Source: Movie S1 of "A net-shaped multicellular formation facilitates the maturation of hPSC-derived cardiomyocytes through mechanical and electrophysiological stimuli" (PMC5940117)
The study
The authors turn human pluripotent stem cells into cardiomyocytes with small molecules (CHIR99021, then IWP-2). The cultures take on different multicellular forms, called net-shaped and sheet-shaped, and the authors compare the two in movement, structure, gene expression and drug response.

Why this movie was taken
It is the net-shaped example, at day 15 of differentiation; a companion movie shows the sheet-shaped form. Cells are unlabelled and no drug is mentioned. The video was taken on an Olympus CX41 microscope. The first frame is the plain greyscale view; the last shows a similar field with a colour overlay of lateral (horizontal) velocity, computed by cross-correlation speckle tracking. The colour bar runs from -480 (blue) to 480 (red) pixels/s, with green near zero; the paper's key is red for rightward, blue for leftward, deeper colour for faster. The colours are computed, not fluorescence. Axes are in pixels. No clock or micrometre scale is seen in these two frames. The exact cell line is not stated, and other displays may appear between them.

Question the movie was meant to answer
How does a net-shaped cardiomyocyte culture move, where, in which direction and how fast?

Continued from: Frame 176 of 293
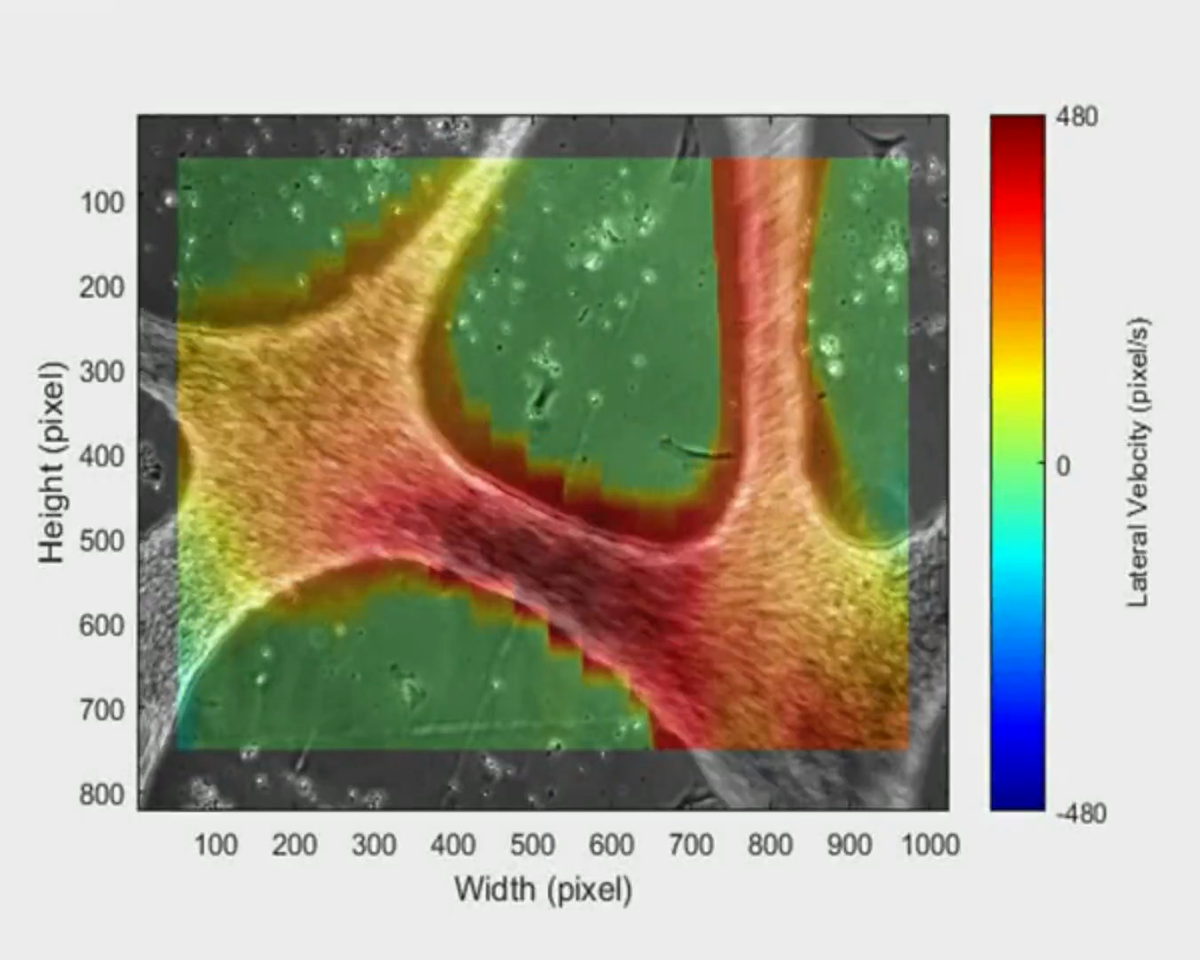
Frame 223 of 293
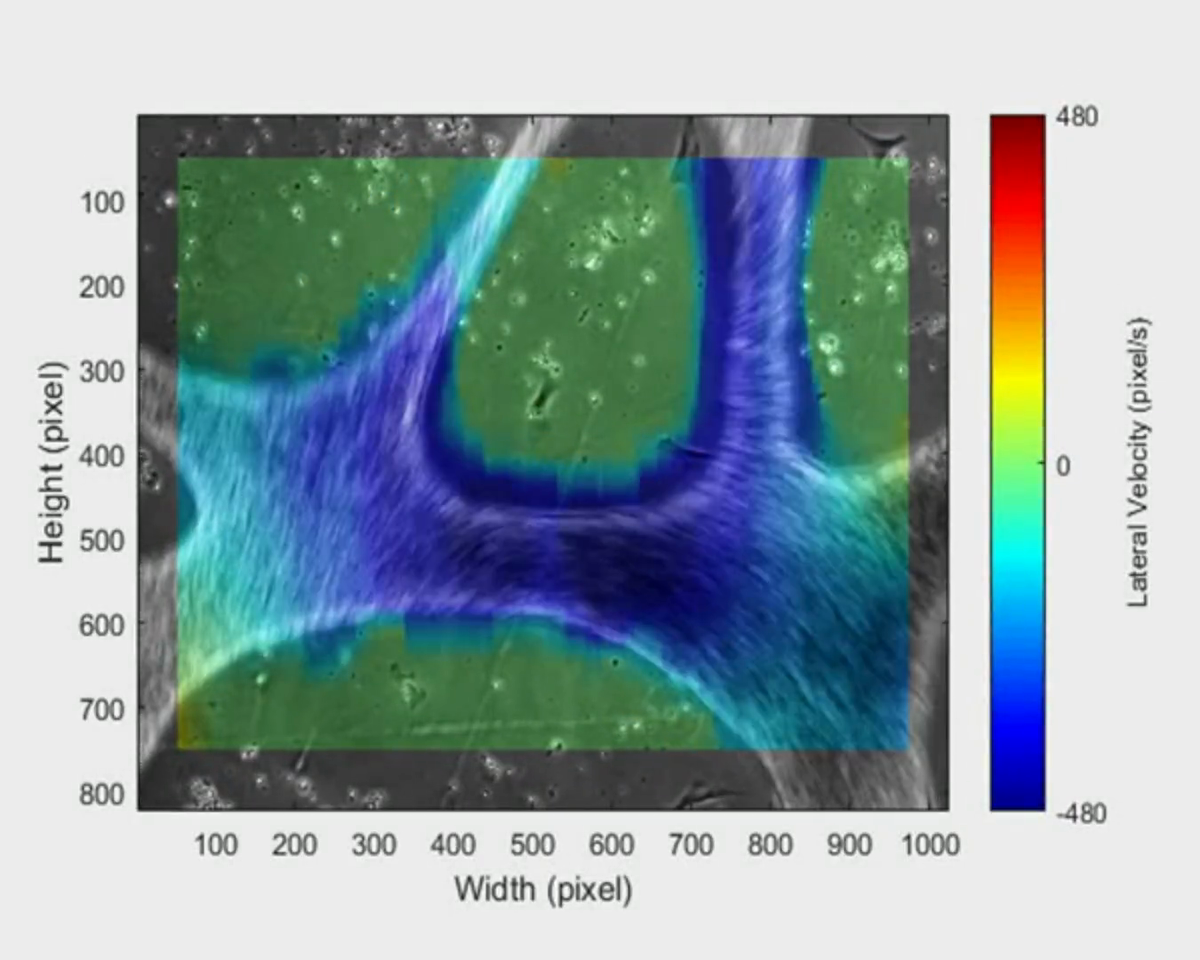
The net reverses into a fast leftward swing, and now its right side leads. The vertical strand turns first while the bridge still moves right. Fast leftward motion then takes in the right junction, passes along the bridge and reaches the left junction and diagonal strand last, as the right junction is already slowing.

Because the left led the previous swing and the right leads this one, a single fixed pacemaker wave is a poor explanation; uneven loading of a loosely held net fits better. The vertical strand looks grainy, almost stopped, just as it maps near top speed, so the map probably reports displacement into the next recorded image.

The right junction also rises and the left descends, levelling the bridge, while the enclosed gap narrows by roughly a tenth across its middle. The bridge therefore shortens, by active contraction or elastic recoil; the vertical strand's length cannot be judged while the upper junction is out of view.

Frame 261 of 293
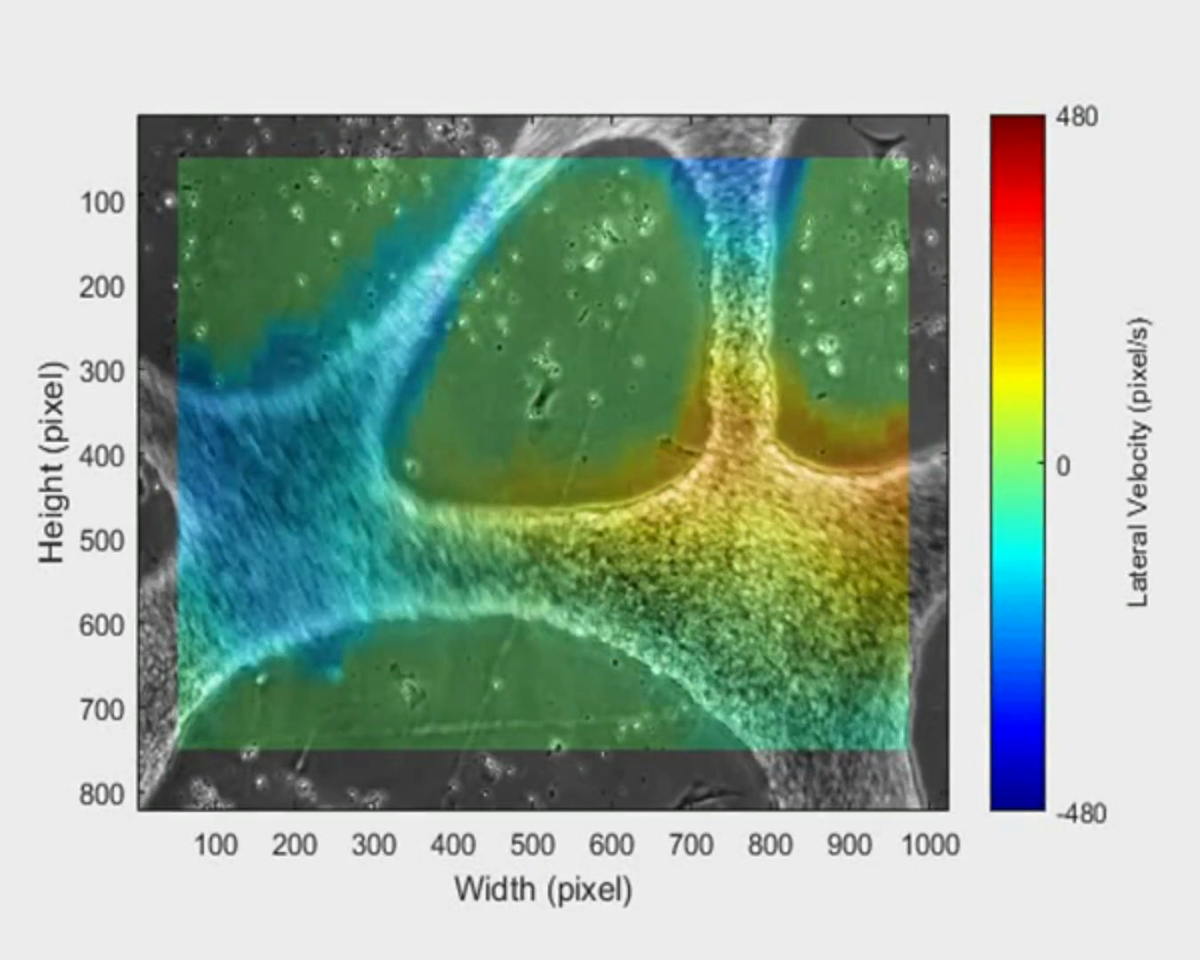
The net turns again, right side first, so its two halves now move apart. The right junction and the base of the vertical strand slow and reverse to moderate rightward motion while the left junction and diagonal strand are still moving fast leftward. The reversal then spreads into the bridge as the left side slows, though it has not yet turned. The bridge is therefore lengthening, and the enclosed gap widens by roughly a tenth at its lower end.

Meanwhile the upper junction descends into view and the vertical strand shortens, with the right junction again grainy and nearly still. The strand's upper part still drifts left as its base moves right, so it pivots as well as shortening. This is the posture of frames 33 to 36 replayed, so it is not a new beat; the support for a repeating deformation is that the unmapped cycles all passed through it. The bridge stretches while the vertical strand shortens. Probably the vertical strand or its neighbours contract while the bridge is pulled or relaxes; the map, blind to vertical motion, cannot decide.

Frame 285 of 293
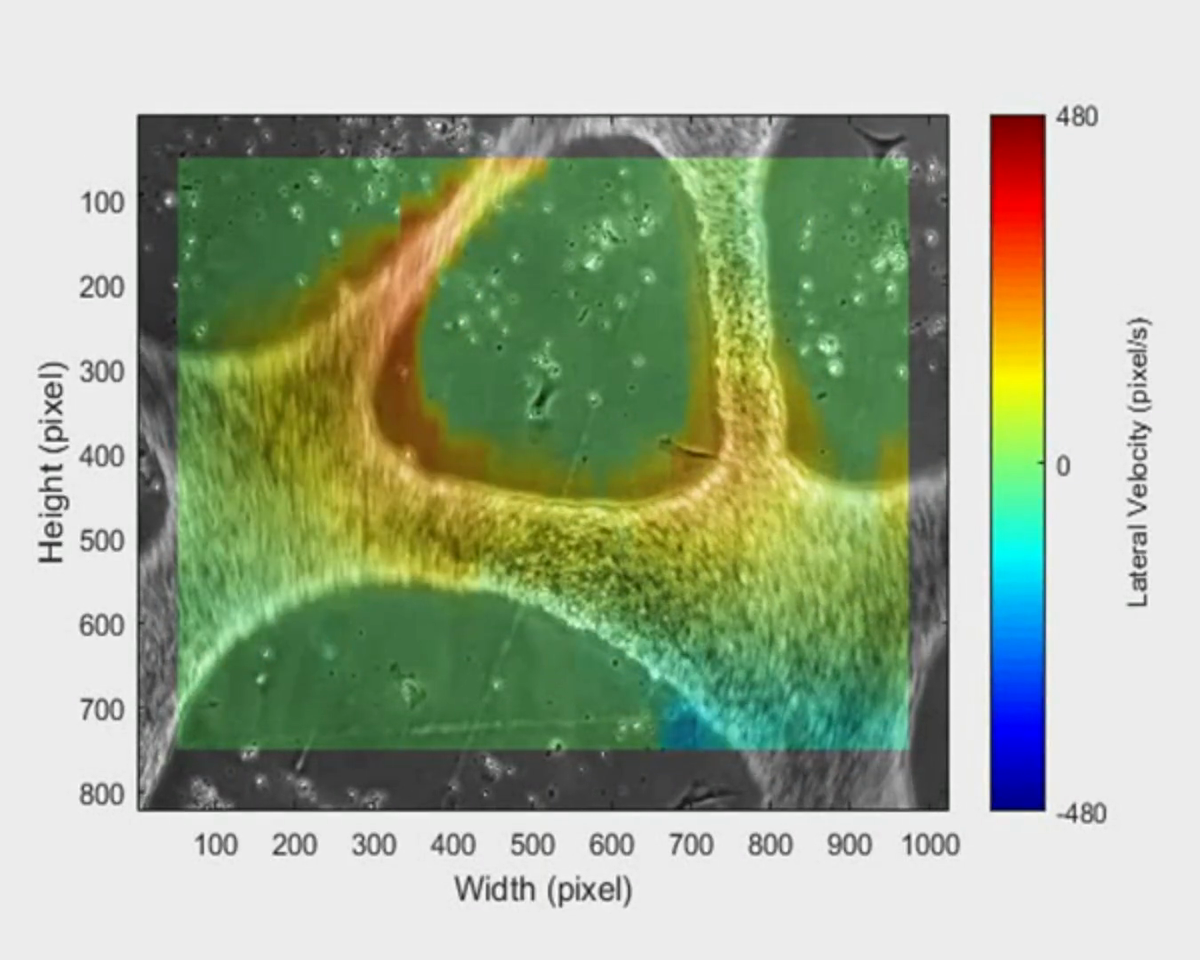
The net completes its turn, and the left side now overtakes the right in the rightward swing. The diagonal strand and the inner corner of the left junction reverse first while the far-left tissue still drifts left. They then reach the fastest rightward speeds in the net, as the right junction slows. Because the left moves faster, the bridge stops being stretched and is about to shorten, with the enclosed gap at about its widest.

The left junction also rises sharply and the right junction starts to drop, tilting the bridge as in the earlier rightward swing. Between recorded images the left junction climbs several times farther than it moves sideways, so the map omits most of its motion here. Below the right junction, tissue drifts left again as it drops, so the pivoting recurs.

This posture nearly repeats that of frame 129, about one full cycle later, although the right junction and bridge sit somewhat lower. The near-repeat supports a regular beat deformation shaped by the net's geometry, but the map spans only this one cycle. The right turned first yet the left became faster, so "leading" depends on the phase chosen and does not locate a pacemaker. The bridge's coming shortening could be active contraction or stored elastic recoil.

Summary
Cardiomyocytes form a connected net of thick strands and junctions that repeatedly deforms and recoils, best explained by spontaneous beating. In other heart cultures, calcium-triggered actin-myosin contraction drives this and gap junctions spread excitation; neither is measured here, and passive sway after each contraction is not excluded. Stationary debris and the exposed spindle-shaped cell show that tissue moves while the dish stays still, so the strands are probably loosely attached between anchored regions.

There is no clock, so times are frame numbers. The opening image is held to frame 24. From 25 to 128 the net goes through about seven and a half regular cycles of some 13.6 recorded images, never wholly still. The left junction reaches its high and low points about five images, over a third of a cycle, after the right, so the bridge rocks. Two swings, near 43 and 111, carry the right junction one and a half to two times as deep as the rest. From 129 the map replays the first cycle of the same footage, about twelve times slower: a rightward swing (to 176), a leftward swing (by 223), a turn led by the right side (by 261) and the left overtaking (285). It is not independent evidence of further beats. Uneven force and attachment explain the phase differences better than a simple one-way wave, although conduction delay is not excluded; in another stem-cell-derived sheet, too, contraction order did not follow excitation order (PMC7511828).

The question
The movie answers this partly. The net moves as coupled but unequal parts, swinging right (176) and left (223), with mixed directions as it turns (129, 261, 285). The bridge and vertical strand approach the limits of the scale (480 pixels/s) each way; the left junction and diagonal strand are also fast at times. The far-left tissue is usually slower laterally, and the gaps are still apart from edge effects of the analysis. The companion sheet-shaped movie is mapped on a scale of only 64 pixels/s and shows a phase when the whole field is almost still laterally, so the net's movement is much larger and more continuous.

Comparing mapped speeds with tissue shifts suggests about 0.05 s between images, hence roughly 70 to 100 beats per minute if the calibration is right. Absolute speed remains unknown without a micrometre scale, and values could clip. Vertical motion is as large as lateral motion but omitted, and on the slanted strand it probably produced a false leftward reading at 129. The pacemaker site remains unknown.

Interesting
First, the left and right junctions travel in loops that turn opposite ways, so the bridge rocks, and tissue below the right junction drifts slightly left as it drops (129, 285). Branches pulling off-centre may pivot each junction. I am sure of the loops, less of their cause. Two-dimensional tracking with strain and rotation maps would test it.

Second, the vertical strand shortens while the bridge lengthens (by 261, and in the unmapped cycles). Some strands may be stretched while others contract, even under near-synchronous excitation. The length changes look real; their cause is a guess. Combine calcium or voltage imaging with strain tracking, then cut one strand with a laser; blebbistatin would separate active force from passive tension. The same imaging would show whether the deep swings at 43 and 111 follow a different excitation.

Third, a spindle-shaped cell stays fixed as the strand slides across it (clear at 73 and 223). The strand probably lifts free of the dish, and the cell may be non-muscle. I am confident it is fixed, unsure of its identity. Side-view confocal imaging, with troponin, vimentin and paxillin staining, would test both.

